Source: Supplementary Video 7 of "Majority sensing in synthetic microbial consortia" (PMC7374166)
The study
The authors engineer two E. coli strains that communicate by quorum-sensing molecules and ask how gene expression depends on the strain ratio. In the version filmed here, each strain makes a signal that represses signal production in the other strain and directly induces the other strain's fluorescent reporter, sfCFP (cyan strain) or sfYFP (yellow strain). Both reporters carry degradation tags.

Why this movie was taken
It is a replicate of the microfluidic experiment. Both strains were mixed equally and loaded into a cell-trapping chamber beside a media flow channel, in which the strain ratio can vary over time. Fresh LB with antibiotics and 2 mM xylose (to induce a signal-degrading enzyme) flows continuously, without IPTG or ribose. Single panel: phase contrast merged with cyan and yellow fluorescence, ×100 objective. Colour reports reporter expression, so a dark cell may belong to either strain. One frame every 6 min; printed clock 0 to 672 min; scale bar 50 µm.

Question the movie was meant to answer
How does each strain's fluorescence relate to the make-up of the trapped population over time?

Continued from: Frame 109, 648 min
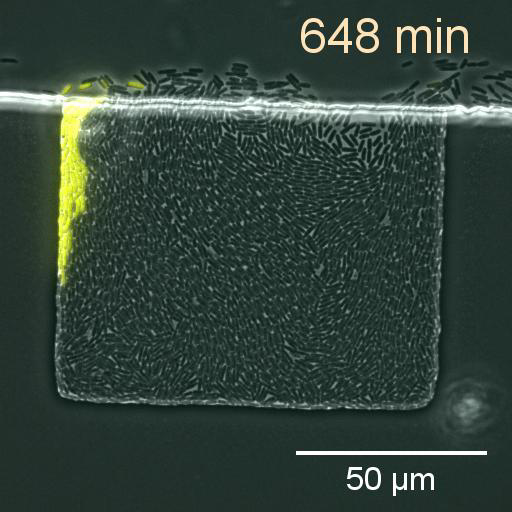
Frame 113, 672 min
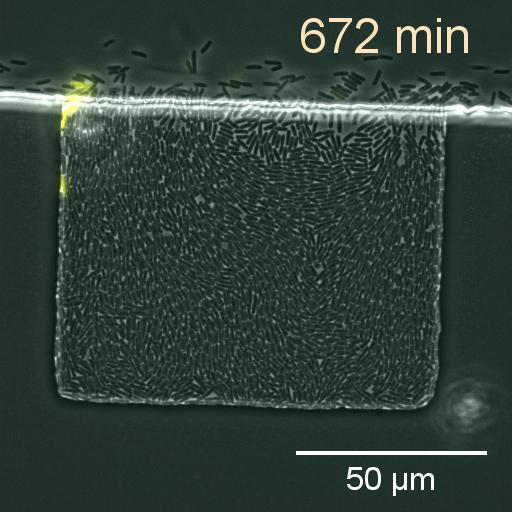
Growth flow has all but eliminated the yellow strain, leaving the trap to a dark population that is almost certainly cyan strain. The bulge pours its cells into the channel by about 660 min, and only a file one to three cells wide remains along the wall. The file's rear accelerates from about 3.5 to 7.5 µm per 6 min, again fitting cumulative growth flow. By 672 min the file has broken into a short remnant at the mouth and a lone cell or two on the wall, well under 1% of the trap. Dark cells fill the roughly 13 µm between them and now hold about 53 µm of wall behind.

Even these last cells remain clearly sfYFP-positive, so the majority's signal probably persists, and fluorescence disappears because responders are lost. Without partners, cyan cells receive no inducing signal and stay dark. Per-cell sfYFP thus reports the cyan strain's dominance, whereas total sfYFP also depends on how many yellow cells remain to report it.

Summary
Each *E. coli* strain secretes a signal that represses its partner's signal production and induces its partner's reporter, so fluorescence reports signal received. Growth in the packed trap pushes cells into the channel and changes which lineages remain. At 0 min the yellow strain's signal probably prevailed: sfCFP lit about two-thirds of the trap, among dark bands of probable yellow-strain senders. Growth expelled the central band by about 54 min, and sfCFP faded almost everywhere by 102 min, as expected for a tagged reporter losing its inducer. sfYFP rose from about 102 min at the closed end and some 20–30 min later in a second lineage. The mixed-side sfCFP refuge collapsed by about 204–216 min, and a faint patch near the mouth was gone by about 258 min. The circuit then stayed in the cyan-strain-dominant state. sfYFP per cell climbed to more than three times its 186 min level before levelling off from about 370 min, while mid-trap yellow lineages were all lost by about 324 min. A corner pocket resupplied the side wall until dark cells displaced it by 612 min, and by 672 min only a few yellow cells remained, still bright.

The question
The movie answers this partly. Each reporter marks the strain receiving signal, so the silencing strain is largely dark. At 264, 396 and 504 min, bright sfYFP marks a minority filling only about 8–10% of the trap inside a dark, presumably cyan-strain majority. Brightness per cell does not track abundance: it rose steadily while the yellow area went from about 4% to 8% and back to 6%, and changed little as that area reached 11% near 450 min and then fell below 1%. Per-cell expression therefore follows partner dominance with a long delay, while total signal also depends on the number of responders. Composition alone does not set the state at each moment: at 0 min, lit cyan cells already exceed half the trap. Dark cells carry no identity marker, so the early ratio is uncertain, and only one reversal, from sfCFP to sfYFP, was seen. Two replicate movies of this circuit (Videos 2 and 8) show the same order, and in one sfCFP lasts more than five hours, which argues against photobleaching as the cause of its loss here.

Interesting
1. The cyan strain was apparently already in the majority while sfCFP was on, and sfYFP per cell then took about three hours to level off, many generations for cells whose outward flow suggests doubling in roughly 20–40 min. The circuit may lag behind composition or remember its loading history, or the yellow strain may be the stronger sender. Confident about the slow rise, though the plateau partly nears the display's limit; the cause is a guess. Constitutive identity markers and trap ratios swept from both directions would separate these.

2. Weak sfCFP persisted until about 204 min near the mixed-side wall, and until about 250 min in a patch near the mouth behind a long filamentous cell, while sfYFP was already bright elsewhere. Signal may act over a limited range, letting opposite states coexist briefly. Moderately sure; slow reporter clearance could contribute. Varying xylose, and so signal degradation, or trap size while mapping both reporters would test this.

3. The corner reservoir lasted for hours, then was lost to sideways displacement. Position and chance may decide which strain survives, but slower yellow-strain growth is possible. Confident about the displacement, unsure of its cause. Replicate traps, swapped reporters and growth rates tracked per lineage would distinguish drift from fitness cost.

